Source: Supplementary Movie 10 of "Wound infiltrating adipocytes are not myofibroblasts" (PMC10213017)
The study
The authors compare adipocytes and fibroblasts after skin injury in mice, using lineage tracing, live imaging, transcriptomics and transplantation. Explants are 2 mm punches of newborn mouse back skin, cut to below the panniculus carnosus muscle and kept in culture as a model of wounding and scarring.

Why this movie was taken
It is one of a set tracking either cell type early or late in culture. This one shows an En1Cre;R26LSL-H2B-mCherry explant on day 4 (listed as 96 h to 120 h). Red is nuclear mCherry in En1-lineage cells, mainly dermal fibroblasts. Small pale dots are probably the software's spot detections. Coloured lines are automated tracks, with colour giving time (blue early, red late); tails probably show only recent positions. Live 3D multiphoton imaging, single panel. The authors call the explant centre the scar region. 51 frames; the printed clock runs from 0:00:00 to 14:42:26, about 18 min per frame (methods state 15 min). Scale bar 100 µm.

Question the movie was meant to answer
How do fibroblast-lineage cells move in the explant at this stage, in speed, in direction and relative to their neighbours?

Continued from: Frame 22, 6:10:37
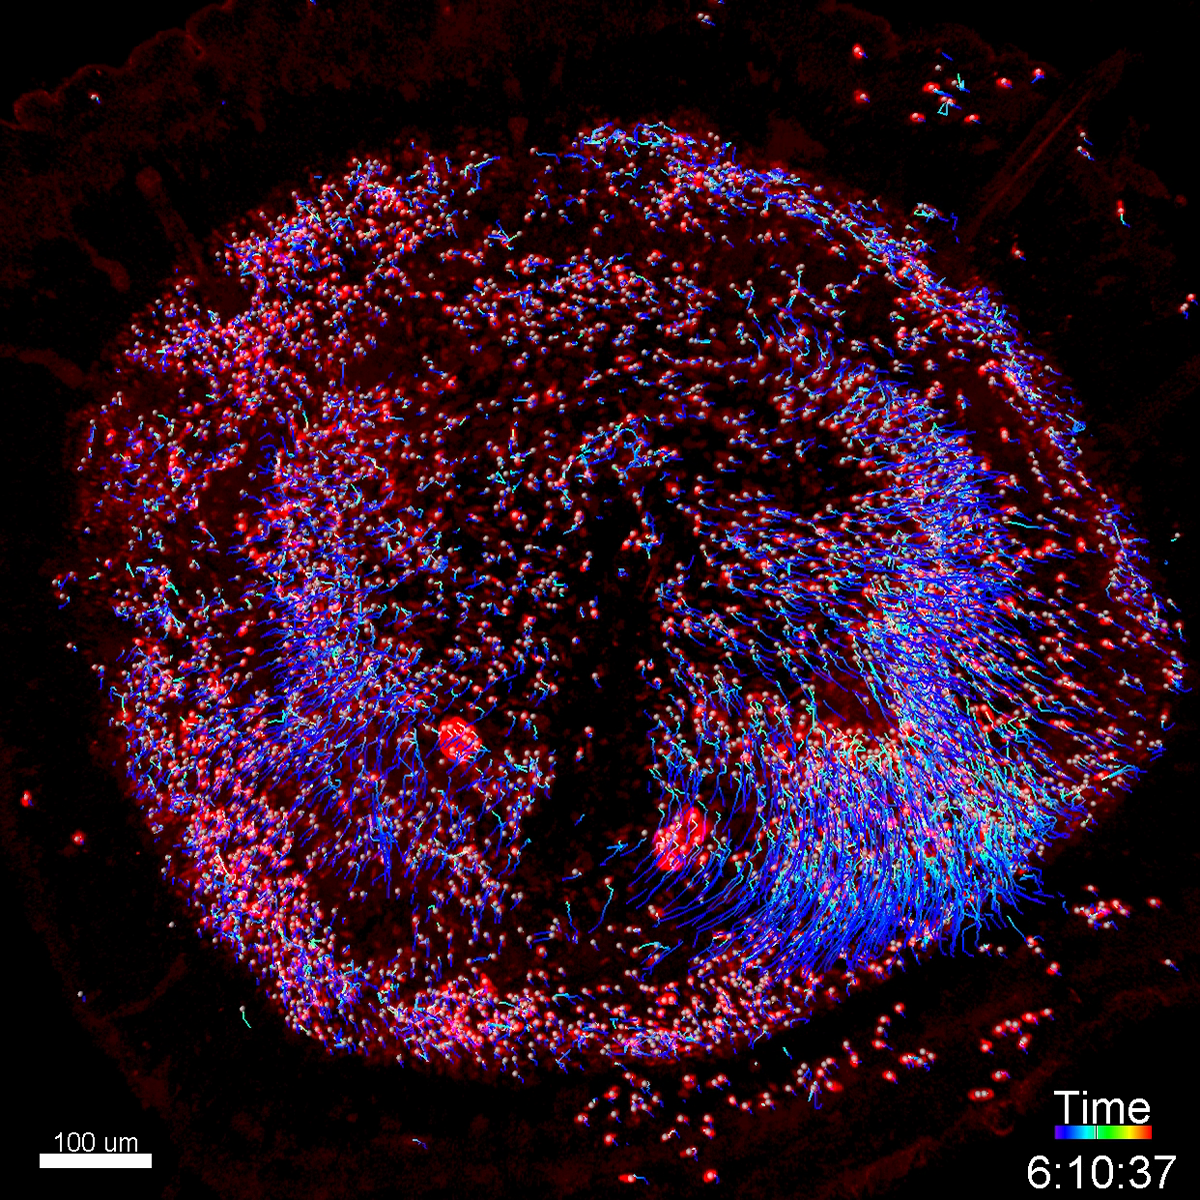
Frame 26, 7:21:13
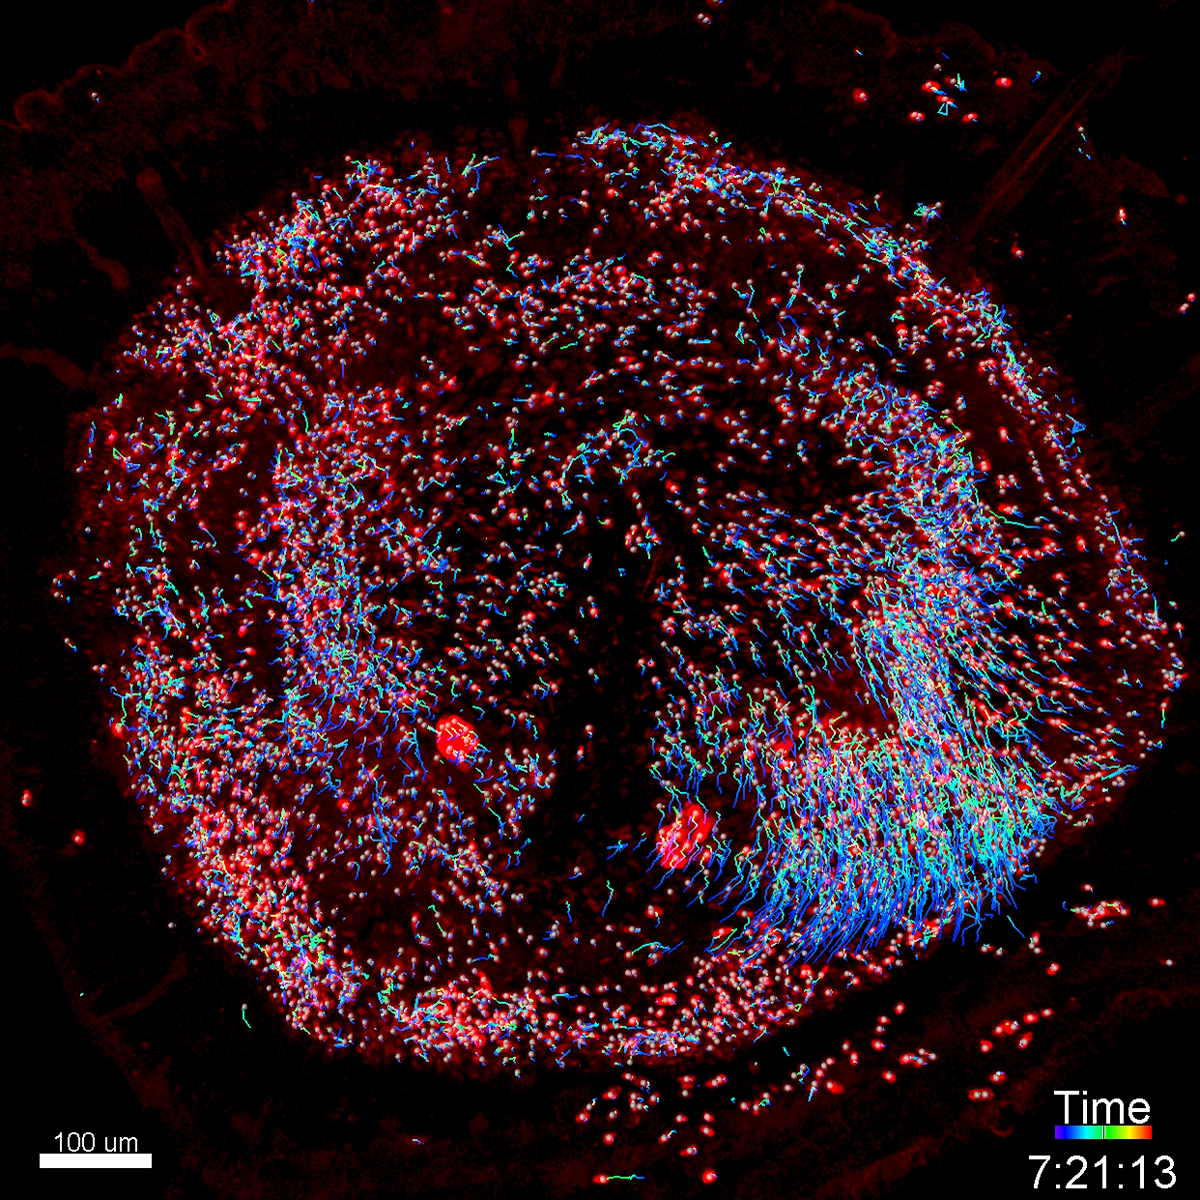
The fibroblast sheet has nearly stalled across most of the explant, leaving slow collective flow of about 2-3 µm/h in the lower flank and the tissue beside its gap. The mass beside the lower cleft moved only about 3-4 µm in 70 minutes, close to its previous pace, and its partner about 2-3 µm, away from the cleft. Most cells outside the explant stayed put, so drift is negligible.

Loss of the old, straight tail segments exposes short, mixed-heading paths in the opposite flank and upper part of the active one. Cells nearest the flank gap still share a heading toward it, but their recent paths are shorter and more jagged. The gap and the cleft remain open.

One labelled cell beyond the lower margin travelled about 25 µm along the margin, most of it within about half an hour, while its neighbours stayed nearly still. It probably crawled by itself, at up to about 40 µm/h, so these conditions still permit individual migration. The stall inside therefore need not mean failing cells; resisting matrix or crowding could restrain them, or early settling may have ended.

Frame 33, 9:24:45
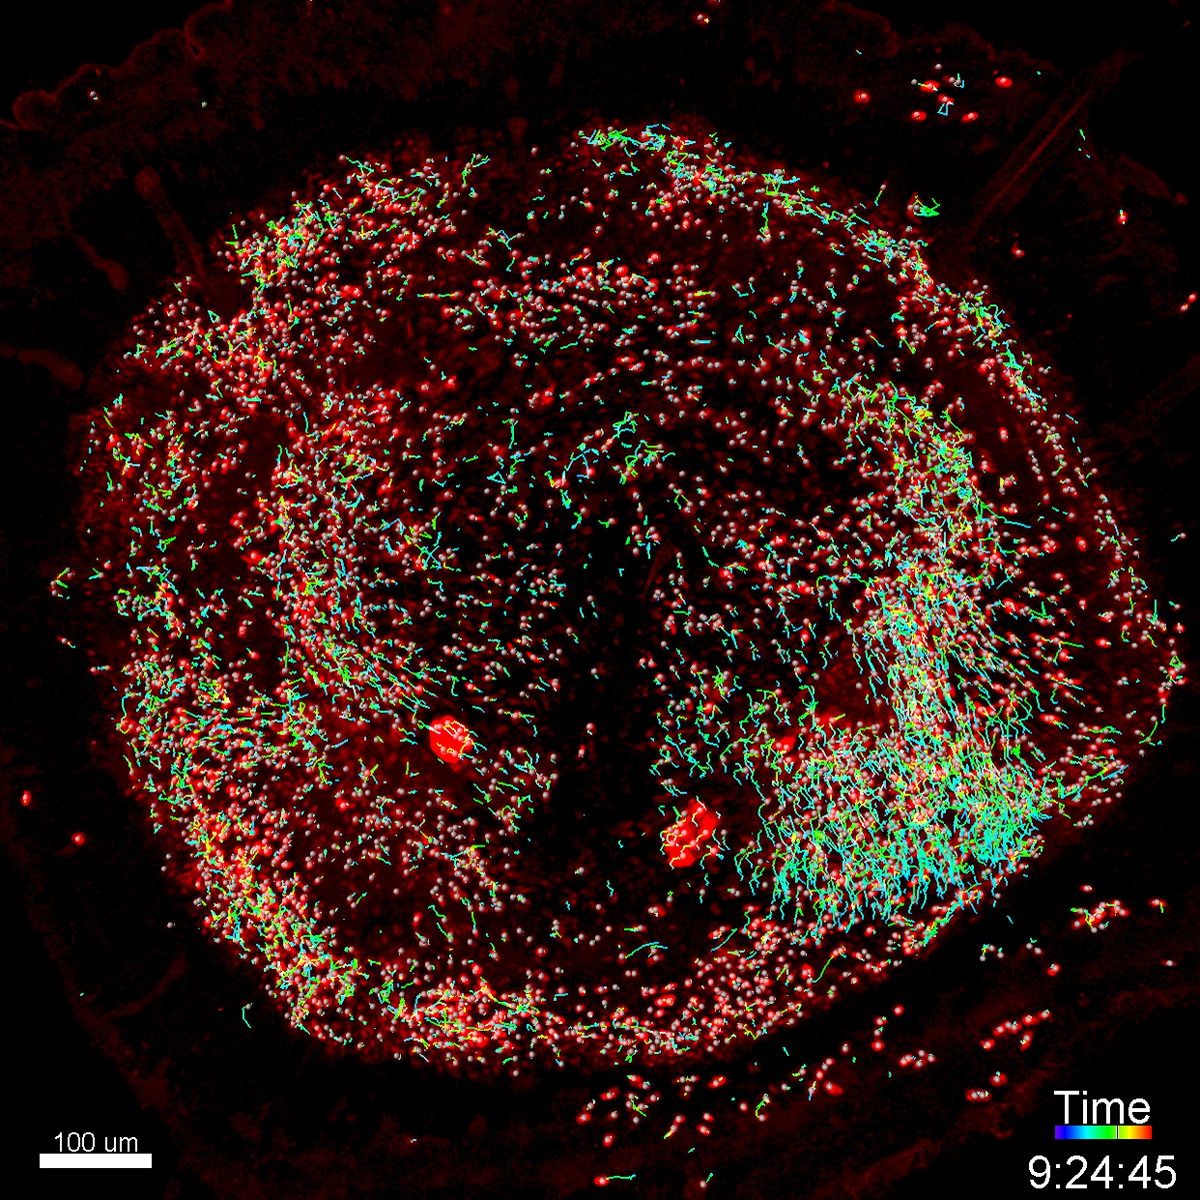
The fibroblast sheet is still creeping in the lower flank, at about 2-2.5 µm/h over the last two hours, against 10-20 early on. Tails there look longer than this because they still hold the last of the earlier flow, back to about 4 h, together with jitter. Beside the flank gap neighbours still broadly share a heading toward it, though their paths are kinked, so some mechanical coupling probably persists.

The two masses beside the cleft each moved only about 5 µm in two hours, but in opposite directions, each toward its own flank. Cells around them lean the same way by about 2-4 µm, and cells outside the explant stayed put, so drift cannot explain this. It suggests that each flank pulls on its own tissue, leaving the cleft open rather than closing it; slow relaxation or unfolding is possible.

Elsewhere, short mixed paths indicate almost no net travel, about 1 µm/h, consistent with fibroblasts held in crowded or stiffened matrix.

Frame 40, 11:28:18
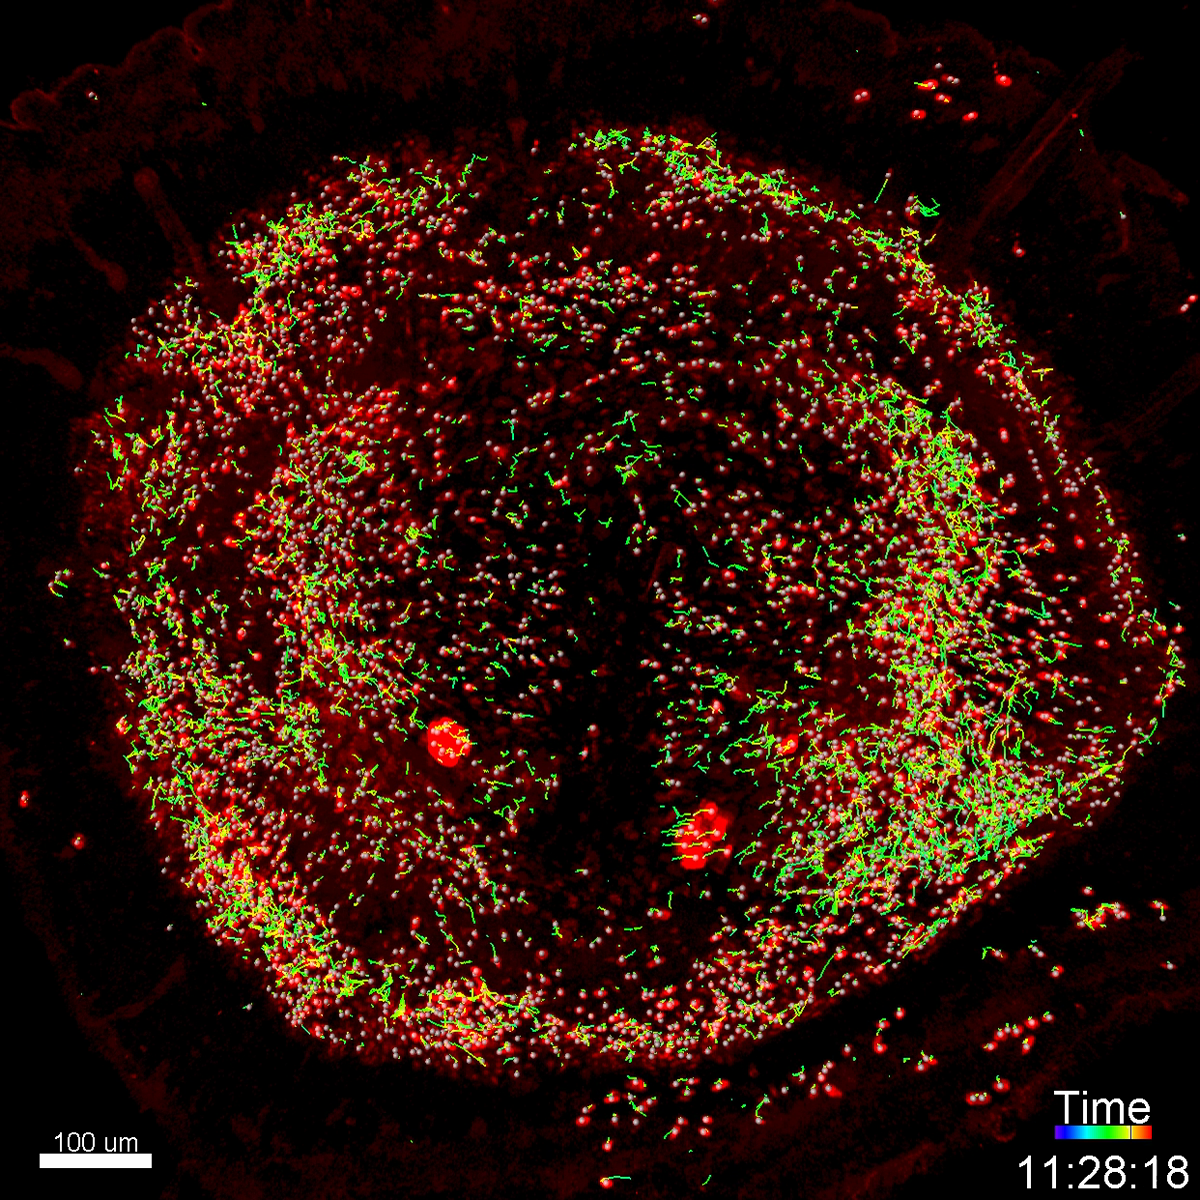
The fibroblast sheet has lost its inward heading, and the slow collective motion that remains is turned sideways, away from the cleft. In the lower flank the long parallel paths have given way to short kinked tails; the cells there now net only about 1-2 µm/h. Some of that change is old fast segments dropping off, not a sudden stop.

The mass beside the lower cleft moved about 10 µm toward its own flank, carrying parallel tails, and fibroblasts around it followed by about 6 µm. Across the cleft its partner moved about 3 µm the other way, and nearby cells by 1-2 µm. Cells outside shifted by only about 2 µm, all together, which does not account for opposite motions. This strengthens the earlier hint that tissue is drawn into the flanks and the cleft is not closing; its lower banks are slightly farther apart. Contraction of denser flank matrix could do this, as could slow unfolding.

Elsewhere, short paths with mixed headings persist, with little net travel; much of their kinking is no larger than the jitter of cells outside, so local crawling is hard to read.

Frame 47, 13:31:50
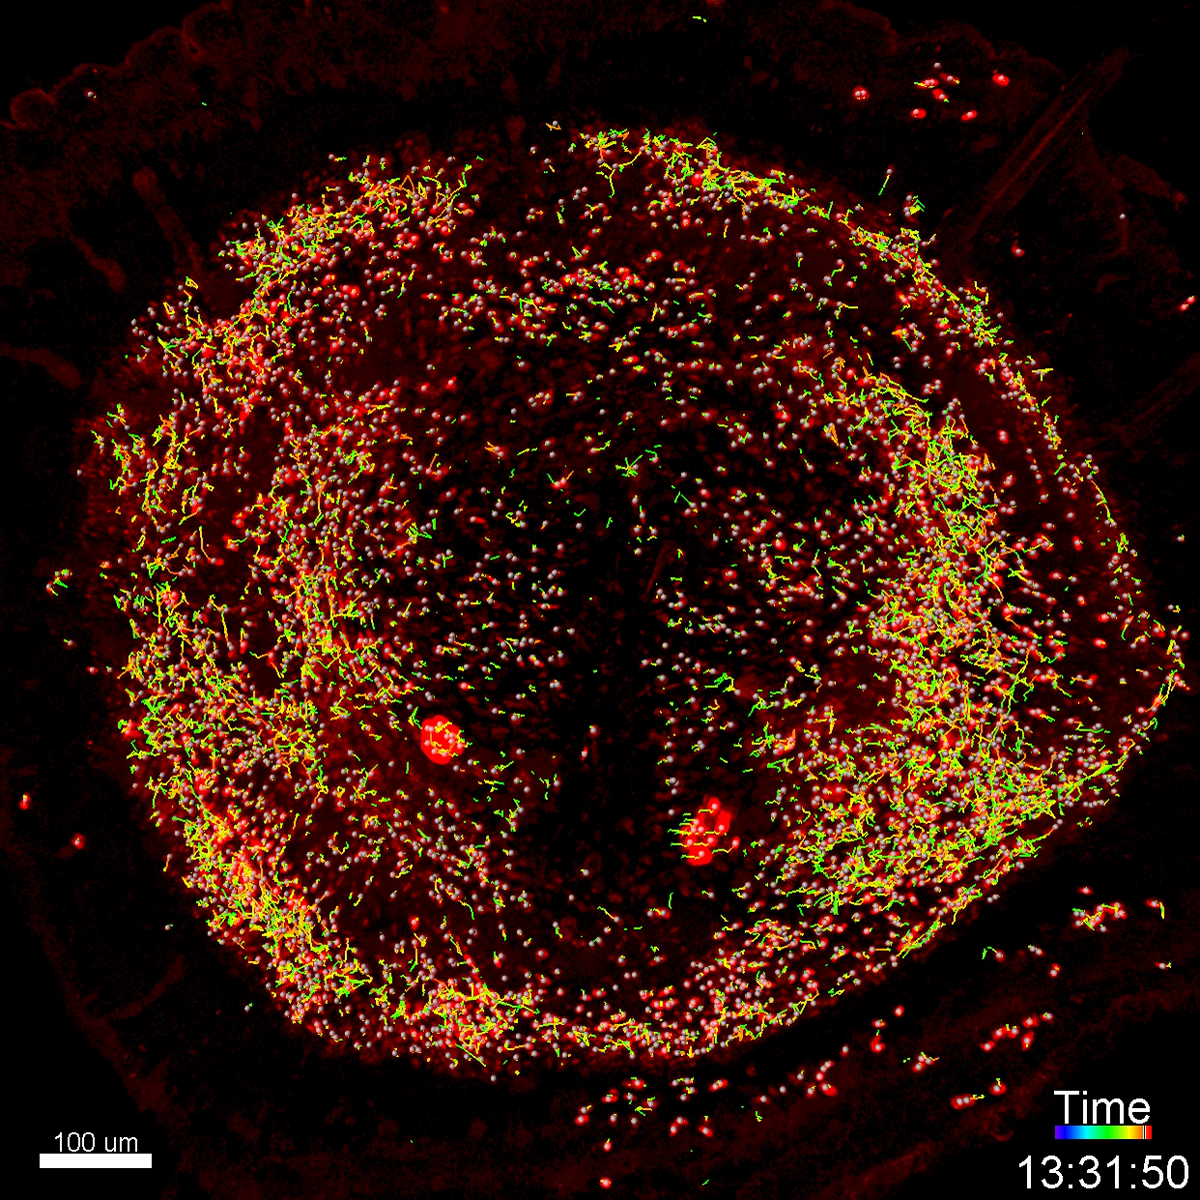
The fibroblast sheet is now almost stationary as a whole, netting about 1 µm/h. The mass beside the lower cleft moved only about 6 µm in two hours, roughly half its previous shift, and its partner about 5 µm the other way. Most cells outside stayed put, so this slow separation belongs to the tissue. The two sides of the lower cleft have now been drawing apart since about 6 h, still consistent with tension within each flank or with gradual unfolding.

In the formerly fast lower flank, tails are short, kinked and mixed in heading, so little of the early shared flow remains. In the opposite flank, some inner-band fibroblasts carry paths of about 20-30 µm running along the band rather than toward the cleft, although most of their neighbours net under 10 µm in five hours. The longer ones may be following aligned matrix, but crowding makes mistaken links between nuclei likely. Much of the apparent shuffling is close to the jitter of stationary cells outside, so it shows little active crawling; cells may be confined by dense matrix and neighbours, or simply quiet.

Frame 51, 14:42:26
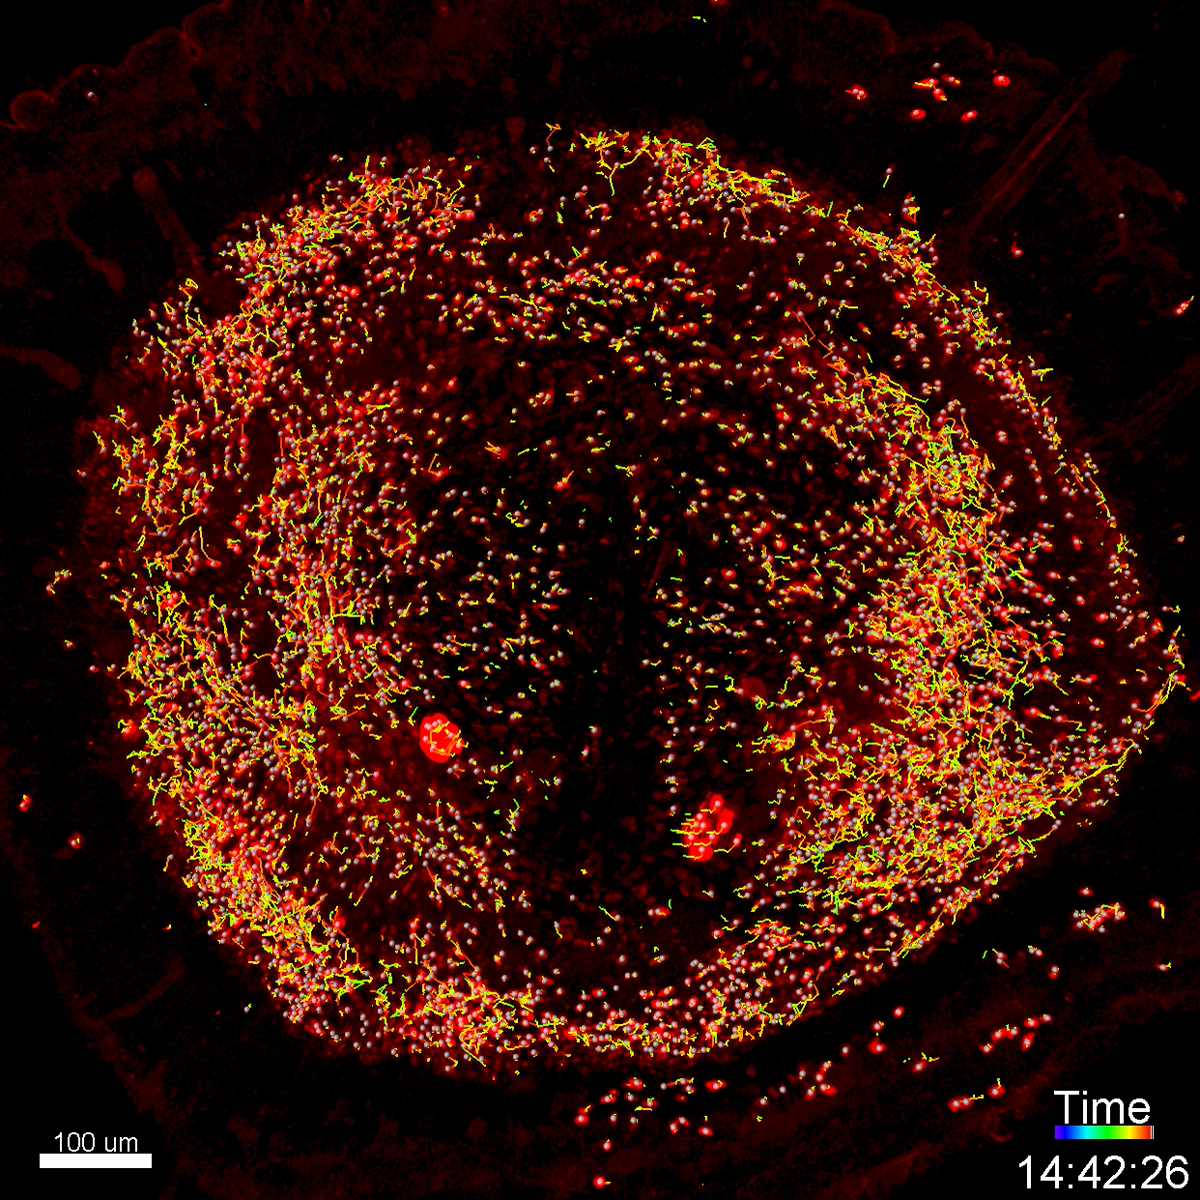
The fibroblast sheet stays nearly stalled to the end. The mass beside the lower cleft moved about 4 µm in 70 minutes, mostly along the cleft and only 1-2 µm toward its own flank, and its partner about 2 µm, so the sideways separation has almost stopped. Cleft and flank gap remain open.

Within the flank bands, fibroblasts keep adding short, kinked segments with little common heading. Along the pointed margin, neighbouring paths run parallel to the edge, probably guided by aligned matrix.

Overall, these cells first moved as a fast, inward, neighbour-matched flow that brought the flanks from about 620 to 560 µm apart and was over by about 4 h, apart from creep beside one flank gap. That sequence fits collective contraction through shared matrix or adhesions until compacted tissue resists further pull. Early settling or curling could contribute. Cells might also be moving in depth, unseen from above; in related explants En1-lineage cells reaching the centre turn toward the epidermis (PMC7648088). Nuclei alone show neither matrix, force nor adhesions, so the mechanism remains inferred.

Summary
En1-lineage cells, mainly dermal fibroblasts, can move a skin explant by crawling or by pulling on matrix and neighbours. During the first two hours both flanks moved inward together, with smooth tracks matching their neighbours'. Net of a field drift of nearly 20 µm, flank bands slowed from about 15-20 to 11 µm/h, and the fastest tissue, beside the lower cleft, averaged about 24 µm/h. At about 2.5 h one lower flank briefly surged to 15-20 µm/h and its margin drew in. By 4 h the flanks had come from about 620 to 560 µm apart, and they came no closer. After that most cells netted only about 1 µm/h, with mixed headings, while tissue beside one flank gap crept at 2-3 µm/h until about 9 h. Tissue beside the lower cleft drew apart slowly instead. The central cleft never closed. The sequence fits collective contraction through shared matrix or adhesions, until compacted tissue resists further pull. Settling, curling or unfolding could contribute, since matrix and force are unseen.

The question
The movie answers this partly. It shows clearly that motion is fast, persistent and neighbour-matched at first (2:03:32), slows by 4:07:05, and has mostly lost its common heading by 6:10:37. Cells along the pointed margin are an exception: their late paths run parallel to the edge. Direction is inward early, but not simply toward the scar centre. Late stepwise motion is close to the jitter of stationary cells, so local crawling is poorly measured, and depth is not shown. Nuclear tracks cannot separate crawling from being carried. In the companion day-4 adipocyte movie (Supplementary Movie 9) convergence also starts fast and ends by about 4 h, whereas day-1 fibroblasts (Supplementary Movie 8) keep converging for 15 h. Adipocytes and fibroblasts may thus ride on the same tissue on day 4, or both explants may settle when imaging begins. One explant each cannot show what is typical.

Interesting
First, the two masses beside the cleft moved apart sideways by roughly 40 µm after 6 h, after one of them reversed direction at 4-6 h. Each flank may be pulling its own tissue away from the centre; recoil or unfolding is the alternative. The separation is fairly certain, its cause uncertain. Cutting one flank by laser and measuring recoil, with matrix imaged in 3D, would test it.

Second, the margin beside the active flank drew inward and straightened, mostly in the first 4-6 h, leaving a pointed corner where late tracks follow the edge. Fibroblasts there may align along a tensed matrix cable. The shape change is clear, tension is a guess. Second-harmonic imaging of collagen, edge ablation and myosin inhibition would test it.

Third, those two masses began diffuse and became bright and compact, much of it within the first hour or two. They could be condensing lineage cells, appendage remnants or autofluorescent debris, or could have moved into a better-imaged depth. Identity is unknown. Spectral imaging, then sectioning and staining for fibroblast, follicle and death markers, would distinguish these.

